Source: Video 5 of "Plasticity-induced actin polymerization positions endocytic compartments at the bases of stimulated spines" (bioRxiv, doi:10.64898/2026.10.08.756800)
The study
The authors stimulate single dendritic spines of cultured rat hippocampal neurons by uncaging glutamate (MNI-glutamate, 405 nm laser, 0.5 Hz for 2 min, a structural long-term potentiation, or sLTP, protocol). They track endosomes and lysosomes in the dendrite.

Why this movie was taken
It is the lysosome example in a set covering four compartment markers. Bright puncta are LAMP1-mEmerald, marking lysosomes. The same dendrite is shown before (Pre, left) and after (Post, right) stimulation; these are separate recordings played side by side, and the stimulation itself is not shown. The blue circle marks the uncaging site, about 1 µm from the target spine head. The white outline appears to be the dendrite and spine boundary from the tdTomato fill (not stated). Images are background-subtracted, bleach-corrected and thresholded, with identical Pre and Post display ranges. Spinning disk confocal or widefield (not specified); the clock runs from 0 to about 20 s per panel. The delay between stimulation and Post is not given. Scale bar 5 µm.

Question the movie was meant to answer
How do lysosomes move and where are they in the dendrite before and after stimulation of one spine, and does anything differ?

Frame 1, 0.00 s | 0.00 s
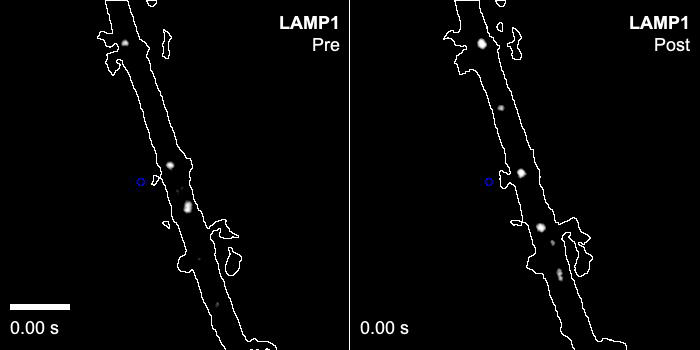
This is a stretch of hippocampal dendrite, a shaft with spines that receive glutamatergic input, and its lysosomes are marked by LAMP1-mEmerald. LAMP1 also labels late endosomes, so some puncta may not be fully degradative. From other work, dendritic lysosomes ride microtubules in both directions, driven by kinesins and dynein, and pause on actin-rich patches, often at spine bases. They degrade membrane proteins delivered from synapses, and some can fuse with the plasma membrane when calcium rises. Glutamate uncaging at one spine should open NMDA receptors, admit calcium and drive actin-based spine growth. The experiment asks whether this local signal also changes where lysosomes stop or how they travel.

At the start of both recordings, the clear lysosomes are sparse and lie in the shaft, with none in the target spine head. Before stimulation, one already sits in the shaft near that spine's base; afterward, one lies directly opposite it, so its presence there cannot by itself be credited to stimulation. The Post shaft holds a few more visible puncta, including one in a previously empty stretch. The target spine's outline is broader and joined to the shaft in Post, consistent with sLTP growth, although a thresholded outline is weak evidence. Motion cannot yet be judged.

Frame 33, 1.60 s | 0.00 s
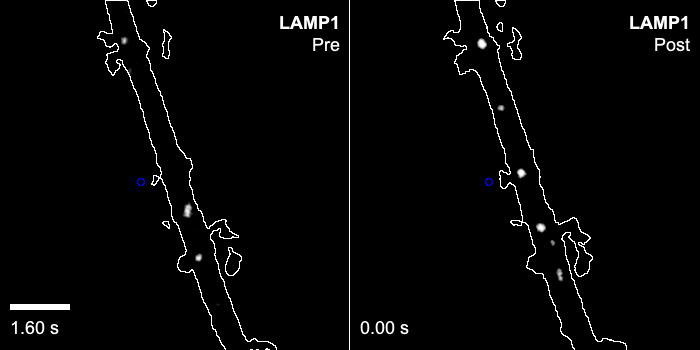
Before stimulation, this dendrite is already moving lysosomes long distances. The one near the target spine's base was passing through: it runs about 8 µm along the shaft in 1.6 s, leaving the spine base without a bright lysosome. It goes fastest at first, overlaps a stationary lysosome within 0.6 s, re-emerges beyond it by 0.8 s, then slows and advances unevenly to a protrusion farther along.

Such directed travel implies motor-driven transport on microtubules, though the average of about 5 µm/s is fast compared with the 1–3 µm/s typical of lysosomes. Kinesin or dynein cannot be assigned because dendritic microtubules have mixed polarity and the soma's direction is unknown. The two probably passed on separate tracks, although one organelle could have arrived while another left. The two-lobed resident, perhaps two touching lysosomes, stays put, as does one at the upper spine cluster, probably tethered or lacking engaged motors.

The Post recording is still held at 0 s, so its unmoving lysosomes say nothing about stimulation.

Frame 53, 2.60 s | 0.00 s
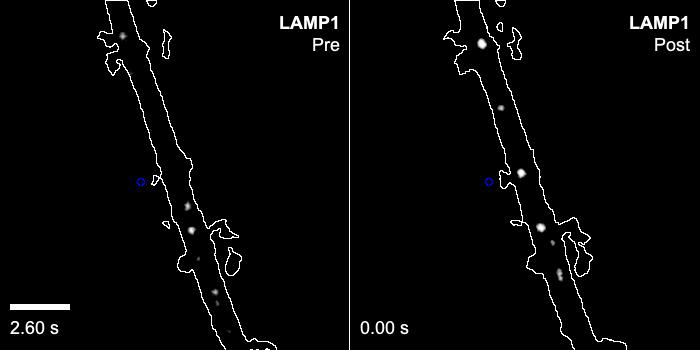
The unstimulated dendrite now mobilises part of a resident lysosome pair while the earlier traveller carries on. The two-lobed body near the target spine resolves into separate puncta by about 2.1 s. One stays, while the other creeps away and then covers most of a micrometre between 2.4 and 2.6 s, in the traveller's direction. This favours two lysosomes in contact, one of which probably gained a productive motor attachment, although fission of one organelle would look similar. The pair as a whole was therefore not stably tethered, as I had suggested.

The traveller adds about 3 µm in 1 s, but in bursts: a fast run, a near-stop from 2.0 to 2.3 s, then slower progress toward a dim stationary punctum. Obstacles, track switching or motor detachment could cause the pause. Its departure from the protrusion uncovers a fainter punctum there. That punctum was already at the same place before the traveller arrived, so it is a resident the traveller passed over, not material left behind.

The Post recording has not started.

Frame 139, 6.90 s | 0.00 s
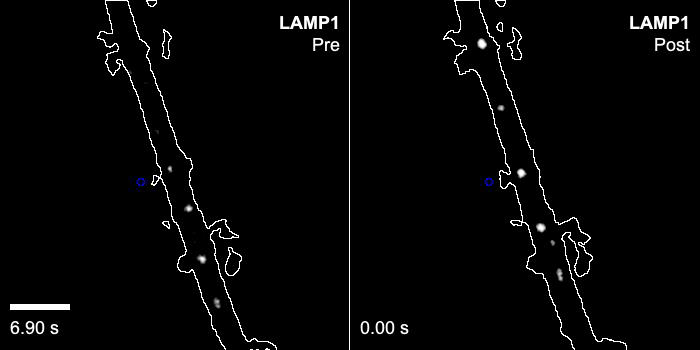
Lysosomes in the unstimulated dendrite now travel in both directions, as expected where motors of opposite polarity, mixed-polarity microtubules, or both are at work. The first traveller runs off the far end by about 3.5 s, and the lysosome at the upper spine cluster leaves the other way by 4.1 s, so it was paused, not stably tethered as I suggested.

The mobile member of the former pair runs about 2.5 µm in 0.7 s, passes the protrusion and creeps on. It backs up about 0.8 µm near 5.1 s, when a lysosome from the far end meets it, then resumes its course. A short tug between opposing motors or contact with the oncoming organelle could explain this. At about 6.2 s it overlaps a second arrival from the far end. One lysosome leaves this overlap toward the protrusion, reaching it by 6.9 s, and one stays behind; which is which is uncertain.

Near the target spine, a lysosome from beyond the protrusion crosses the remaining pair member, briefly brightening its position at about 5.0 s. It then halts about 1 µm short of the spine base from 5.3 to 6.2 s, and leaves at 7–8 µm/s. Another passes the same place at 6.7 s, slowing only beyond it. Stops near this spine therefore occur without stimulation, and not every lysosome makes one.

The Post recording has not started.

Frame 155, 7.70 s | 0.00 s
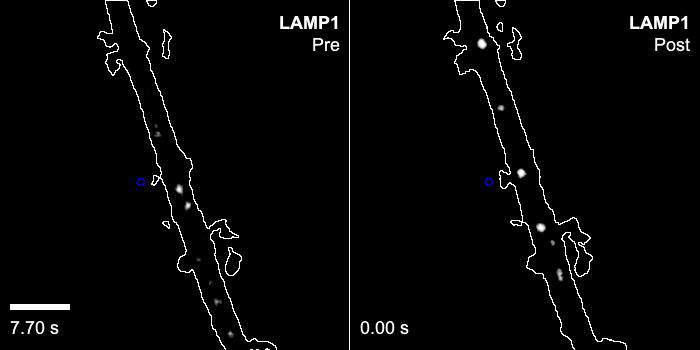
The unstimulated dendrite now sends a bright lysosome toward the target spine. It leaves the protrusion and covers about 6 µm in 0.8 s, reaching the shaft just short of the spine base. It came out of the earlier overlap beyond the protrusion, where another lysosome still sits. It may therefore be the former pair member, reversed by opposing motors or a switch of track, or the far-end arrival simply continuing its run; the movie cannot separate these. Its 7–8 µm/s is very fast for one motor-driven lysosome.

It closes on the remaining resident by 7.4 s, and a bright punctum re-emerges beyond by 7.6 s. Passing is likely, since the resident's position stays occupied, but an exchange of places is possible. The protrusion keeps a dim punctum, the resident that the bright one had masked.

Beyond the spine base, the lysosome that had halted beside the spine stops again and drifts back about 0.8 µm by 7.3 s, toward the dim one following it. The follower covers about 2.4 µm in 0.6 s and overlaps it at 7.5 s, and both then move away from the spine, about 0.7 µm apart by 7.7 s. Contact or a shared track might have restarted the first, though chance timing is possible. Another lysosome enters from the far end of the shaft.

The Post recording has not started.

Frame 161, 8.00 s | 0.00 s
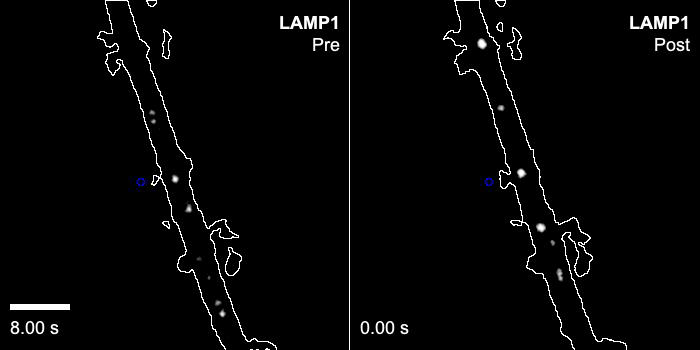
The unstimulated dendrite now brings a bright lysosome to the shaft opposite the target spine's base, close to where one sits in the first Post frame. Such occupancy therefore arises without stimulation, and only the length or frequency of stops could reveal a response. The lysosome covers about 0.6 µm in the first 0.1 s, then 0.3 µm over the next 0.2 s. It is slowing but has not stopped; a local obstacle or partial motor disengagement could explain this.

The lysosome it left behind shifts slightly the other way, probably within a loose tether, and their clear separation supports passing or exchange rather than lasting fusion.

Beyond the spine, the dim lysosome and its companion advance together by about 1.1 µm, keeping their spacing. They may share a track, or be linked or parts of one carrier. The newcomer at the far end travels the same way, about 1.8 µm, and closes on a nearly stationary dim punctum.

The Post recording has not started.

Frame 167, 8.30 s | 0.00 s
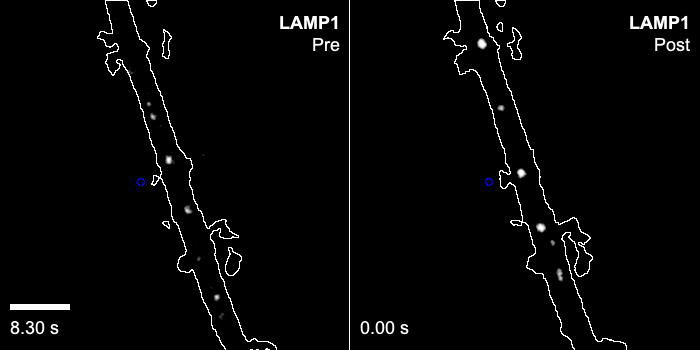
The unstimulated dendrite shows how brief a stop at the target spine can be. The bright lysosome keeps within about 0.1 µm of one position opposite the spine base for about 0.2 s, until 8.1 s, then leaves in its original direction, covering about 1.7 µm in 0.2 s. Resuming the same way fits a motor team that stalled or briefly let go, rather than capture at the spine. This stop is shorter than the one of nearly a second that another lysosome made close by.

Farther on, the leading dim lysosome pulls ahead of its companion, widening their gap from about 0.7 to 1.2 µm. This weakens my suggestion of one carrier; a flexible link remains possible.

At the far end, the newcomer meets the punctum ahead of it, overlaps it at 8.1 s and emerges beyond, while the other moves about 1 µm the opposite way. They probably passed on separate tracks, though brief contact with some exchange of material cannot be excluded. Another faint punctum also drifts toward the far end, fading, so opposing traffic shares this short stretch. The resident stays put.

The Post recording has not started.

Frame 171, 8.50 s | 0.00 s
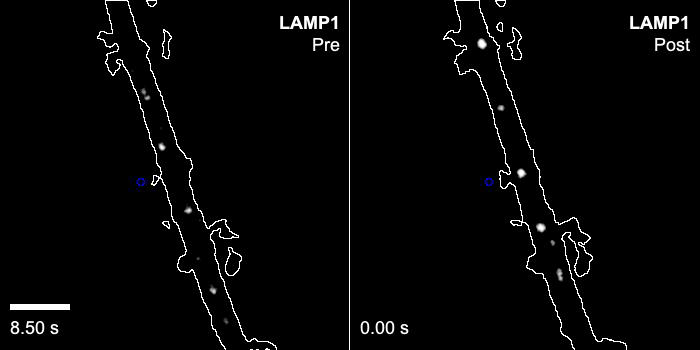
Having left the target spine, the bright lysosome in the unstimulated dendrite keeps going without reversing. It covers about 0.6 µm in each 0.1 s and is now roughly 3 µm beyond the spine base. This steady run at about 6 µm/s fits motors that are fully re-engaged, so the earlier stop had no visible lasting effect on its transport.

Ahead of it, the trailing companion catches up with the dim lysosome. The leader slows while the companion moves about 0.9 µm, closing their gap from about 1.2 to 0.6 µm by 8.4 s, and then both advance about 0.8 µm together. This stretch and recovery makes a flexible link more plausible, though a brief obstacle to the leader on a shared track would look the same.

At the far end, the newcomer slows to about 0.2 µm in 0.1 s before picking up slightly, while the dim punctum it passed continues the opposite way. The resident and the protrusion's dim punctum stay put.

The Post recording has not started.

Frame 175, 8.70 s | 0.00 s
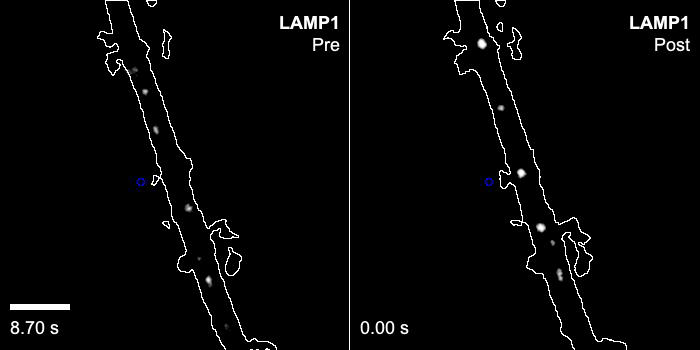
The lysosomes beyond the target spine, in the unstimulated dendrite, now separate into independent movers. The dim leader runs about 2 µm in 0.2 s to the shaft beside the upper spine cluster, fading on the way, while its companion advances only about 0.6 µm. Their gap opens from roughly 0.6 to 2 µm, so my flexible-link idea now looks unlikely: each probably has its own motors, and the leader's earlier slowing was more likely a brief obstacle or loss of motor force. The fading may reflect fast motion or a change in depth.

The bright lysosome continues the same way, about 0.9 then 0.6 µm per 0.1 s. It dims and stretches along the shaft, as would motion blur or tension on the organelle, and is catching up with the companion.

Nearer the far end, the newcomer surges about 0.6 µm, then slows to 0.2 µm, some 2 µm short of the protrusion's stationary punctum. The resident holds its place.

The Post recording has not started.

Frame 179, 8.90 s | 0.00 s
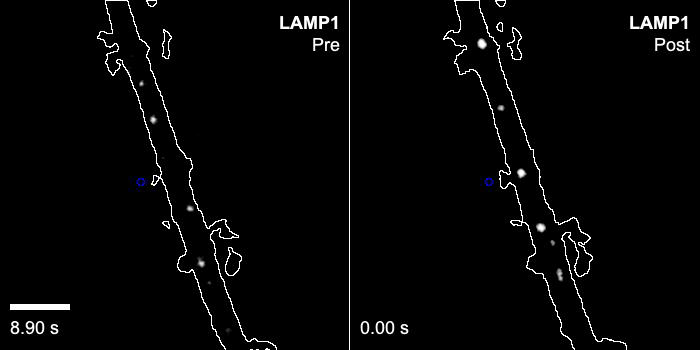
The unstimulated dendrite now carries its travellers forward in a brief stop-and-go. The bright lysosome and the companion ahead of it each move no more than about 0.2 µm in 0.1 s, then 0.6–0.8 µm, so their gap stays near 3.2 µm and the bright one is no longer catching up. Similar timing 3 µm apart could be coincidence or movement of a shared microtubule; two steps cannot decide. The leader disappears beside the upper cluster, probably by leaving the focal plane or falling below threshold, so its fate is unknown.

The newcomer speeds up, from about 0.6 to 0.8 µm per 0.1 s, and reaches the protrusion's dim punctum, where their signals merge. This could be passing or contact; fusion cannot be inferred from one overlap. Behind it, a faint punctum is uncovered near its 8.7 s position. It is probably the faint one that was drifting in this stretch from 8.0 to 8.4 s, before the newcomer crossed it, so there is no need to suppose that the newcomer shed material. The longer-standing resident below the target spine stays put.

The Post recording has not started.

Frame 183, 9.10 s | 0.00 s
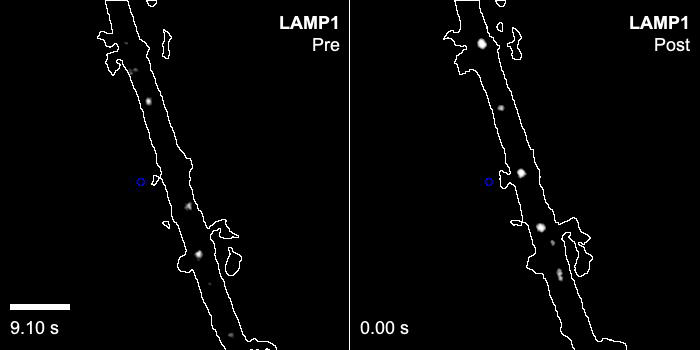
The unstimulated dendrite keeps moving lysosomes away from the target spine while the newcomer emerges from its encounter at the protrusion. The newcomer overlaps the dim punctum there at 9.0 s and continues past it in two steps of about 0.4 µm, slower than its approach. This favours passing with some drag from crowding or contact, although a joined pair moving together is possible because no separate dim punctum is clearly left behind.

Beyond the target spine, the bright lysosome covers about 1 µm, then 0.6 µm. The companion advances about 0.6 µm per step, so the earlier matched timing does not hold and shared microtubule movement becomes less likely. The companion dims and breaks into faint spots, probably as it leaves focus. A faint punctum reappears beside the upper cluster, perhaps the missing leader.

The resident shifts about 0.2 µm and becomes irregular, consistent with a loose tether.

The Post recording has not started.

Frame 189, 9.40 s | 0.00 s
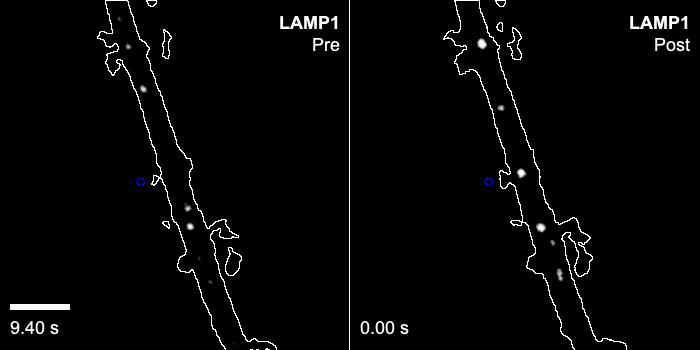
The newcomer lysosome now speeds away from the protrusion toward the target spine in the unstimulated dendrite. It moves about 0.6 µm, then 0.9 µm in each following 0.1 s, and ends about 1.5 µm short of the resident. A dim, stationary punctum reappears behind it at the protrusion. This makes the joined-pair idea unlikely: the two most likely passed, and any drag was temporary. The resident stays within about 0.2 µm, so nearby transport does not dislodge it.

Beyond the target spine, the leader has not been lost, as its earlier disappearance might have suggested. It and the companion advance roughly 2 µm each along the upper-cluster shaft, speeding up and slowing together while about 2.3 µm apart. Shared microtubule movement could produce this, but the bright lysosome behind them nearly stops at 9.3 s before resuming, so the whole track is not shifting. Independent motor-driven runs with similar timing remain possible.

The Post recording has not started.

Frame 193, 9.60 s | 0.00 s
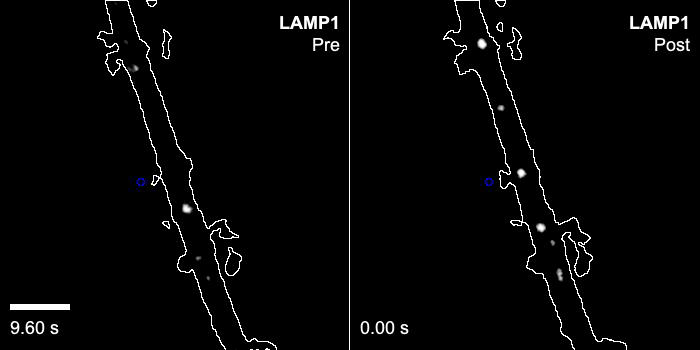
The unstimulated dendrite brings the newcomer lysosome onto the resident below the target spine. The newcomer slows to about 0.6 µm in the first 0.1 s, then covers roughly 0.9 µm, and the two merge into one brighter, lobed spot at the resident's position. The added brightness fits two organelles overlapping. Earlier encounters here ended in separation, so passing is the likelier outcome, but contact or the start of fusion cannot be told apart yet.

Beyond the target spine, the bright lysosome runs steadily at about 9 µm/s to the near edge of the upper cluster, while its companion slows almost to rest there. Their gap shrinks from about 3.8 to 2.4 µm, so their movements remain independent. The bright one dims and spreads across the shaft, probably from defocus or a change in track; splitting is possible. The leader drops out of view, probably moving beyond the field or focus.

The Post recording has not started.

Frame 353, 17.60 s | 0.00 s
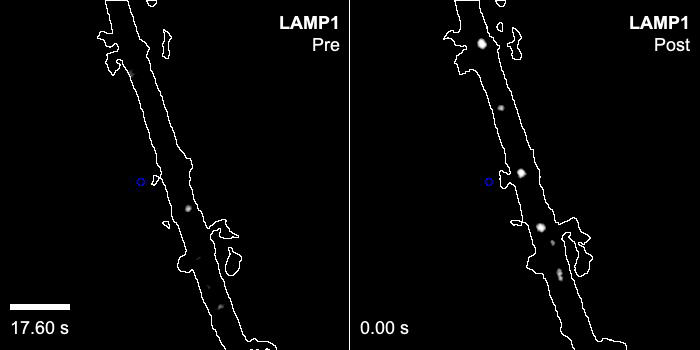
The unstimulated dendrite clears its burst of traffic and settles into a quieter spell. The merged spot below the target spine separates by 9.7 s. The resident is then as bright as before the meeting, so there is no sign of lasting fusion or of a large transfer of LAMP1 membrane. The other lysosome, probably the newcomer, moves on and halts from 9.9 to 10.1 s about 1 µm short of the target spine's base, near where an earlier one had stopped for almost a second. Several lysosomes thus pause in this stretch before any stimulation, as a standing obstacle such as an actin patch could cause. In other work, dendritic lysosomes often stall at such patches, many of them at spine bases (PMC6669925). It then crosses the remaining 16 µm to the field edge by 12.5 s, averaging nearly 7 µm/s. The earlier bright lysosome leaves the same way by 10.3 s, and only faint puncta remain around the upper cluster.

The resident holds its place to within about 0.3 µm through 17.6 s, probably tethered or without engaged motors. The dim puncta around the protrusion also barely move.

A new lysosome appears at the far end at about 14.4 s, waits from 15.0 to 16.2 s, and has moved about 1.8 µm closer to the target spine by 17.6 s.

Traffic past this spine thus varies strongly within seconds without stimulation, so a short Pre–Post comparison needs caution. The Post recording has not started.

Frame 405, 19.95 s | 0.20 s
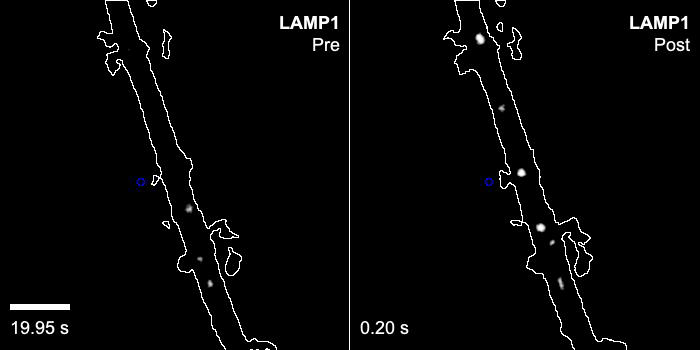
Before stimulation, a lysosome makes one short run and then stops at an occupied stretch of shaft. The organelle from the far end advances about 2 µm by 18.4 s, at roughly 2.5 µm/s, a typical motor-driven speed. It then stays within about 0.3 µm until the recording ends. It stops about 2 µm short of the protrusion, where a faint punctum already lay and the earlier newcomer slowed, so crowding, contact or a local obstacle may hinder transport there. From 19.4 s a faint punctum leaves this spot and reaches the protrusion's resident by 19.8 s. It is perhaps the earlier occupant or a piece split from the new arrival, and it shows that the site does not block all movement. The resident below the target spine still holds its place.

The Post recording now starts, with lysosomes moving both ways. The bright one at the upper cluster moves about 0.45 µm away from the target spine in 0.2 s. Beyond the protrusion, a two-lobed body moves about 0.5–0.8 µm toward the far end and elongates, through motion blur or stretching. The lysosome opposite the target spine has not moved, but 0.2 s cannot distinguish capture from the brief stops seen without stimulation.

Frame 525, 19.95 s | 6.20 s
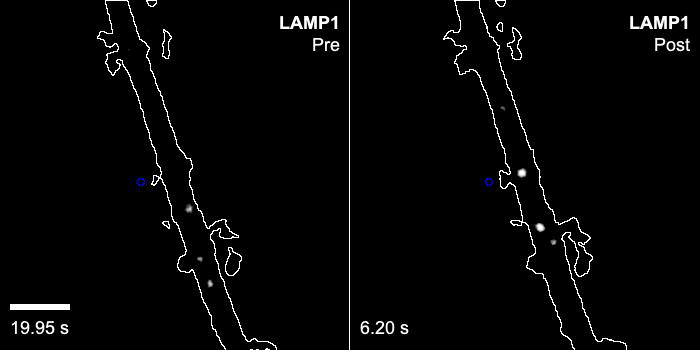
After stimulation, the lysosome opposite the target spine now behaves as a sustained resident. It stays within about 0.2 µm of its starting position through 6.2 s, in the shaft rather than the spine head, whereas the lysosomes that stopped near there before stimulation left after about 0.2 to 0.9 s. Probable causes are anchoring on actin at the spine base, perhaps reinforced by calcium entry, or disengaged motors. Yet the bright lysosome about 5 µm away, its dim neighbour and the dim punctum on the spine's other side also barely move, and a resident away from the spine held its place throughout Pre. Stationarity alone therefore does not show spine-specific capture.

Transport has not been switched off everywhere. The mover at the upper cluster runs out of the field by 1.1 s at nearly 4 µm/s, and the one beyond the protrusion leaves by the far end by about 1.2 s at about 6 µm/s, as fast as many runs before stimulation. Both were heading away from the target spine. No obvious newcomer replaces them, but Pre also had a quiet spell.

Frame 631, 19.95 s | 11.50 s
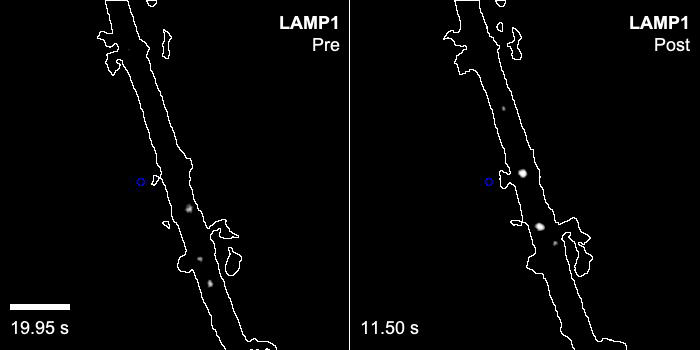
The lysosome opposite the target spine remains held in the shaft, keeping within about 0.2 µm through 11.5 s, far longer than the stops of 0.2 to 0.9 s seen near there before stimulation. The other three visible lysosomes are held too: the bright one about 5 µm away and the dim punctum on the spine's other side only jitter, and the dim neighbour shifts by about 0.2 µm. This small, non-progressive motion fits tethering or disengaged motors. Because it is shared along the shaft, it still does not single out the stimulated spine.

No traveller is seen after the first 1.2 s, so this quiet spell is already longer than any in Pre. A fast lysosome would need several seconds to cross the whole field, so bright traffic is unlikely to have been missed. Transport may be damped along this dendrite, perhaps by calcium acting on motor adaptors, but chance gaps in a sparse population could look the same.

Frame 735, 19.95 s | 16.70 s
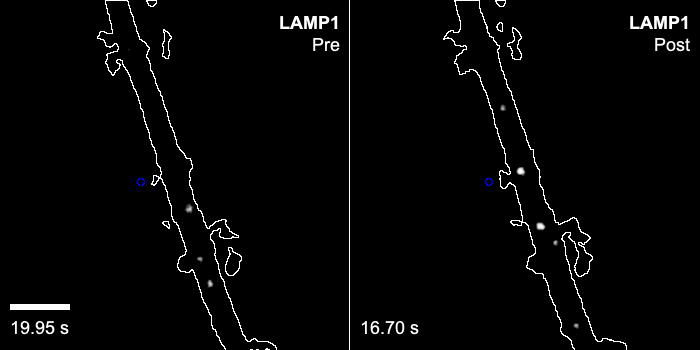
The stimulated dendrite gains a lysosome at its far end, ending the quiet spell. It is carried in at 11.6–11.9 s at about 4–5 µm/s and then stops abruptly. It jitters within about 0.2 µm for more than four seconds, and from about 16.3 s moves on toward the target spine, covering about 0.6 µm by 16.7 s. Fast transport is therefore not abolished, which weakens the case for dendrite-wide arrest. The sudden stop and long wait fit motors that disengage, or a local tether or obstacle, and a lysosome near this stretch waited about a second before stimulation too.

The lysosome opposite the target spine is held less rigidly than I described. It slides about 0.5 µm along the shaft toward the upper cluster between 13.2 and 15.0 s, then drifts slightly back. It stays in the shaft beside the spine, while its bright neighbour moves no more than about 0.1 µm, so whole-dendrite drift is unlikely. A loose tether or a brief, unproductive motor pull would fit; neither can be credited to stimulation.

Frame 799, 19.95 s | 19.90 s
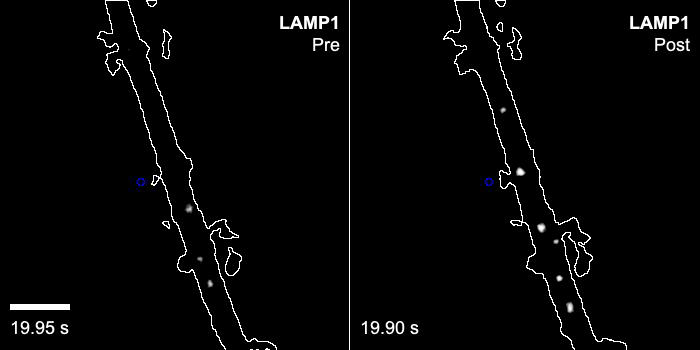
The stimulated dendrite resumes lysosome delivery toward the target spine, so my suggestion of damped transport along the whole dendrite now looks unlikely for the Post recording as a whole. The far-end lysosome moves about 0.6 µm by 17.2 s, then about 3 µm in the next 0.8 s, averaging nearly 4 µm/s, as if its motors engaged fully. A second enters behind it at about 4 µm/s, pauses from 18.2 to 19.1 s, and resumes.

The leader stops from 18.0 to 19.7 s almost exactly where a lysosome settled late in Pre, then moves another 0.6 µm. Stopping at the same place in both recordings favours a lasting local obstacle or tether there, independent of stimulation.

Opposite the target spine, the lysosome keeps within about 0.2 µm, and none enters the spine head. Its prolonged stay differs from the brief Pre stops nearby, but its neighbours also stay, so spine-specific capture remains unproven in this single dendrite.

